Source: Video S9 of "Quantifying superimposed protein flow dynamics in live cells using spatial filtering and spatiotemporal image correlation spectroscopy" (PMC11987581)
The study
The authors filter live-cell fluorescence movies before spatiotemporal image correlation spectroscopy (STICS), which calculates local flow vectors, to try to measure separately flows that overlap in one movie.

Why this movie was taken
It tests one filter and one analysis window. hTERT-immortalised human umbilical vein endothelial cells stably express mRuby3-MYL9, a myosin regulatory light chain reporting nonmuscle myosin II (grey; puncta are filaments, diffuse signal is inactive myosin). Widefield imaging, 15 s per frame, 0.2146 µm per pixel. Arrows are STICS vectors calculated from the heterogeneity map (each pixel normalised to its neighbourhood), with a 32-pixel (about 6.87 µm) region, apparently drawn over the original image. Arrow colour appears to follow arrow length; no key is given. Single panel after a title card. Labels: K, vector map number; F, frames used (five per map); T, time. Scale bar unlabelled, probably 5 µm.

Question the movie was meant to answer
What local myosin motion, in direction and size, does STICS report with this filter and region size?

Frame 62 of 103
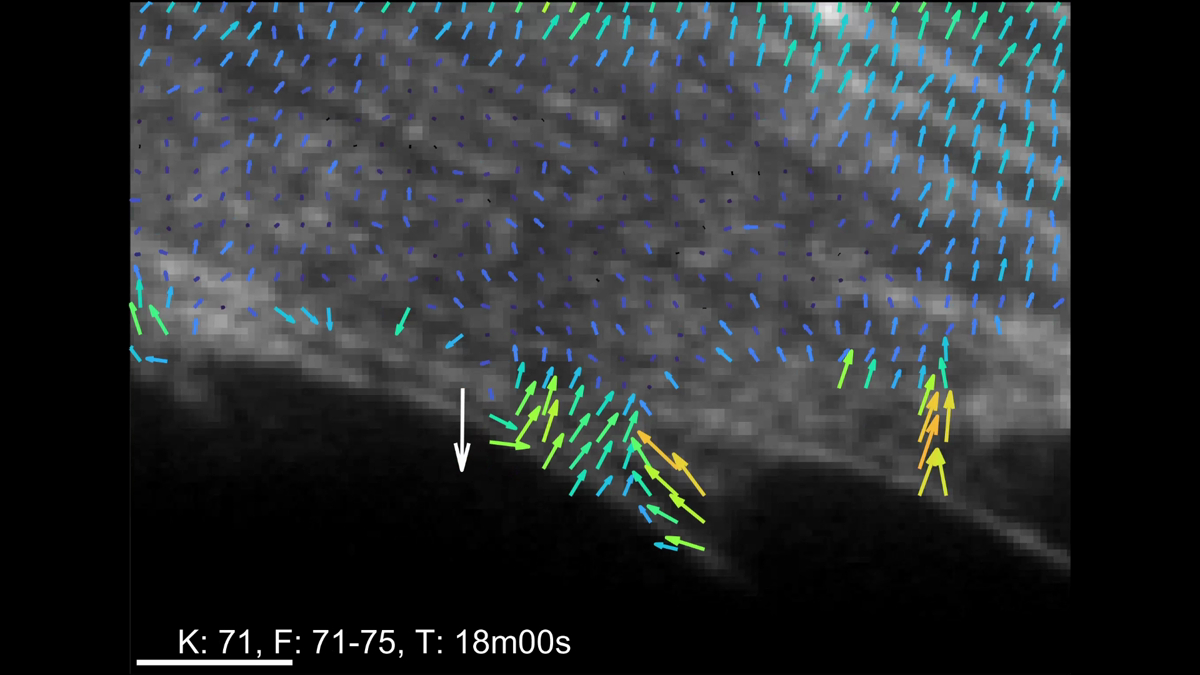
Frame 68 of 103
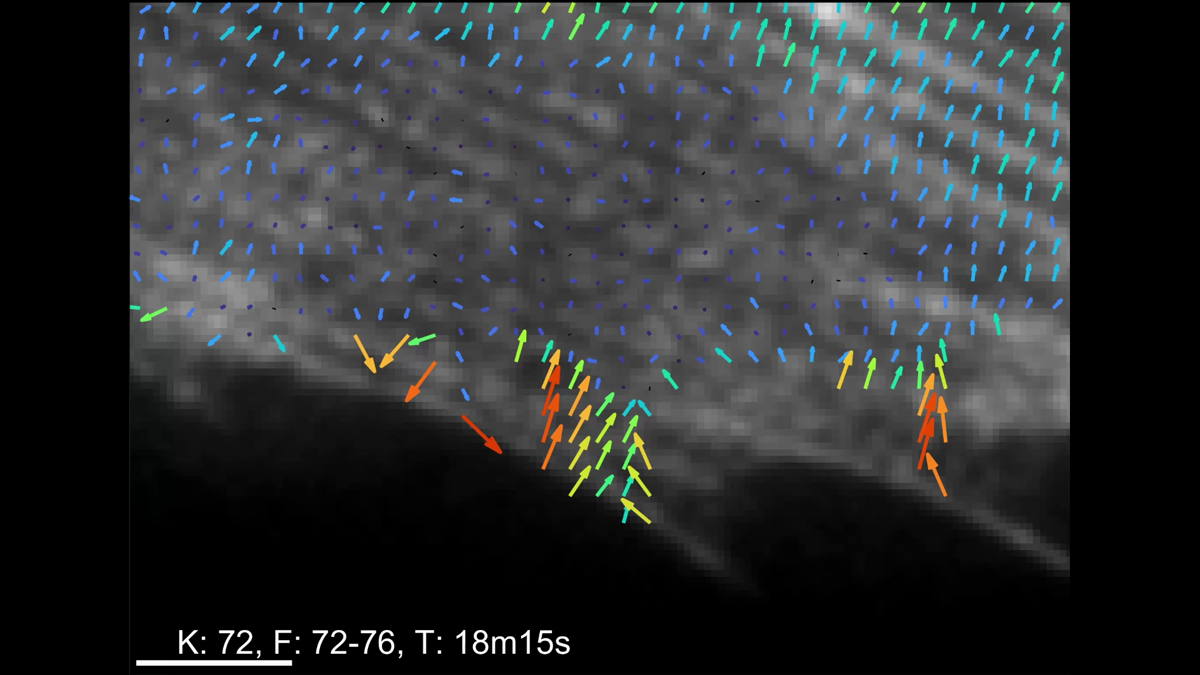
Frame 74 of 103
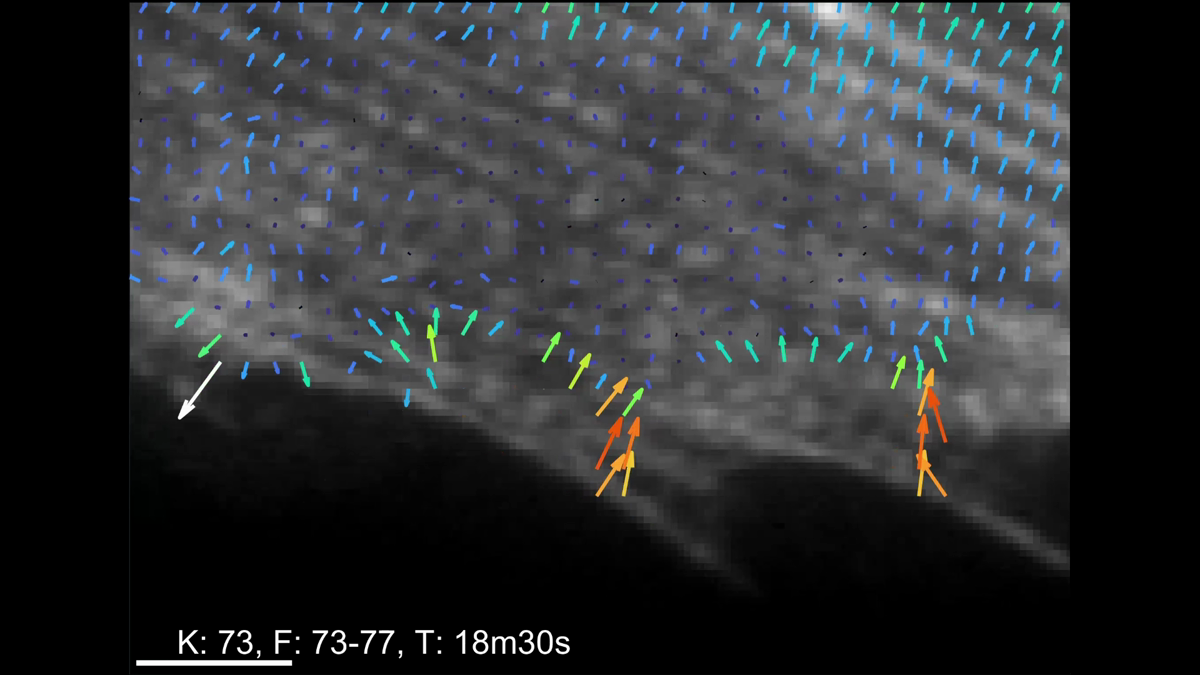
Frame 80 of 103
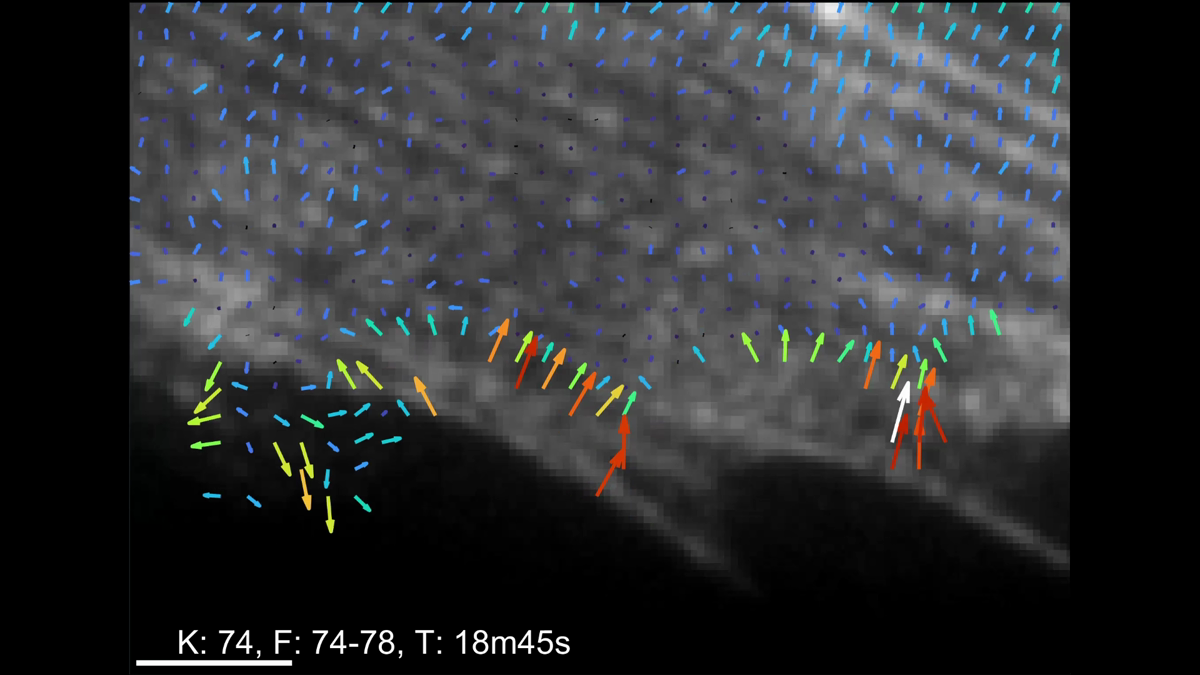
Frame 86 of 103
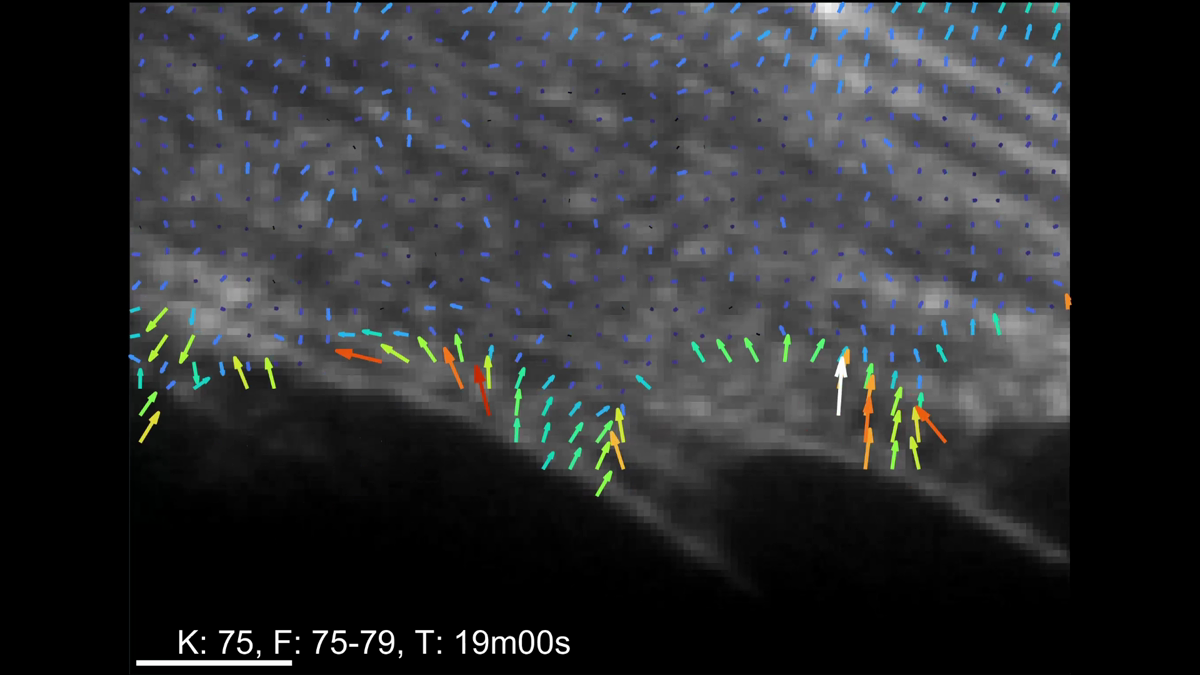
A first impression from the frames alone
Edge vectors turn toward one along-edge direction as the field-wide shift fades, as if a second flow is unmasked. From 18 min to about 18 min 45 s the middle group mostly points inward with a tilt toward the far group. By 19 min to 19 min 30 s, vectors beside the former outward patch, over the concave margin and in much of the far group tilt the other way, toward the myosin-rich margin. Over the same period the bundle vectors shrink almost to nothing. A simple inference is that edge vectors sum two motions, a shift shared by the field and a steady slide along the edge. When the first fades the second sets the direction. This would be an in-movie case of the superimposed flows the study wants to separate, with no change in cortical flow needed.

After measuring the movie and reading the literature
Steady sideways myosin slide beneath shared image shift
In one cell filmed for about four minutes, myosin texture near the edge slides leftward at a fairly steady pace while the whole picture shifts upward by a similar amount that fades, so the measured direction of motion appears to turn, although the arrows drawn in the movie follow this clearly in only one of three places.

First, what failed or could not be run. The arrows drawn in the movie follow the proposed model in one of three margin groups; drawn directions do not match my tracked directions map by map; direct subtraction of the shared shift reduced direction scatter in 8 of 12 comparisons. There is one cell, about four minutes, no fixed reference and no independent repeat.

The observation is partly right. Bundle vectors fade almost to nothing by K77. The far group turns smoothly from 69 to 133 degrees over K71-77. The middle group scatters and is clearly turned only at K77. The left group first points outward, so its turn is partly a reversal.

The mechanism was tested on arrow-free images of the same cell and times in movie s010. Bundles and interior shift up together at about 0.2-0.25 um/min, nearly stop at K75 (19 min), then partly resume. Margin texture shares this shift with a frame-to-frame gain of 0.8-1.1 (interior reference). What remains is a leftward slide of about 0.2-0.25 um/min, strongest beside the margin and small by 18-28 pixels. In a STICS-like recalculation, angular scatter fell at three of three stations after subtraction, with or without the exterior: masked, 23 to 14, 15 to 7 and 14 to 5 degrees. Without subtraction the middle station turned from 126 to 179 and back to 132; with it, 157-180. Brightness change alone does not mimic the slide.

So the reader's two refutation tests, subtraction and masking, did not refute the idea in the recalculated motion, but my copy agrees only moderately with the authors' arrows (median cosine 0.65-0.70). Instability of windows overlapping the black exterior may be the larger cause of what is drawn. Other evidence against: the left station's residual still turns late, the strand outline hardly follows the shift, and the deep interior residual is slightly reversed. The slide lies some 10-20 degrees off the margin by eye, and part may be the strand moving sideways. The 16-pixel movie turns and returns as expected in the middle group but without significant correlation; the unfiltered movie shows no clear turn.

The source paper already reports right-to-left puncta movement beside this margin, says images were registered, and advises registration against cell movement. What I did not find there is a remaining shared shift as large as the measured flow. Its cause, and the cause of the slide, are untested. This is a technical caution and a new case of known phenomena. The next test is registration to a fixed reference in several cells.

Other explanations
(a) Edge/exterior instability of 32 px windows as main cause of the drawn arrows' turning and scatter: about 50%. For: arrows lie over black exterior, A and B scatter, fade predicts C only. Against as an account of the image motion: slide and turn survive exterior masking.
(b) Real change of cortical flow direction: 15%. For: residual A turns over K76-78, residual speed varies (B 0.13-0.23 um/min). Against: B and C residual directions are near constant in a check.
(c) Noncontiguous brightness wave: 5%. Against: it runs the other way and simulation gives no false motion.
(d) Strand or concave margin moving sideways, plus aperture error on edge-parallel fibres, as part of the slide: 25%. For: strand flank and concave edge move. Against: slide also found at A, on straight margin.
(e) Interior flowing away from the edge instead of a shared shift: 15%. For: outline at the strand hardly moves. Against: margin texture gain near 1.

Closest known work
PMC11987581 (opened; source, nearest): same cell, already reports right-to-left puncta motion and advises registration. Left as new: a shared shift remaining in this crop, its subtraction, the decay of the slide with distance from the edge, and the turning of edge direction.
PMC11347286 (opened, passages; review): myosin-driven flow of myosin II and F-actin along stress fibres, faster without alpha-actinin (citing Katsuta 2023). Same kind of along-bundle flow; no edge band or shift issue in the passages read.
PMC4714978 (not opened, abstract): arcs flow centripetally, not along the edge.
PMC10022679 (not opened, abstract): drift-correction software; the general drift problem.
Five searches showed no report of the turning-vector effect in the titles and openings returned; that is a limited search.

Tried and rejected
Immobile-component subtraction: agreed worse with the authors' arrows (cosine 0.21-0.42), dropped. First registration script failed on a library argument; replaced by least squares that recovers a planted shift. Bundle fade as predictor of all three arrow groups: expected sign and strong for C, none for B, opposite for A. Scatter after direct subtraction: down in 8 of 12, so it does not prove constancy alone. Intermediate row 36-46 px: smaller slide (0.08-0.11 um/min), scatter down in only 2 of 4. s009 arrow digitising: few separable arrows at some stations, so weak. Tracking featureless exterior as a fixed reference: not attempted.

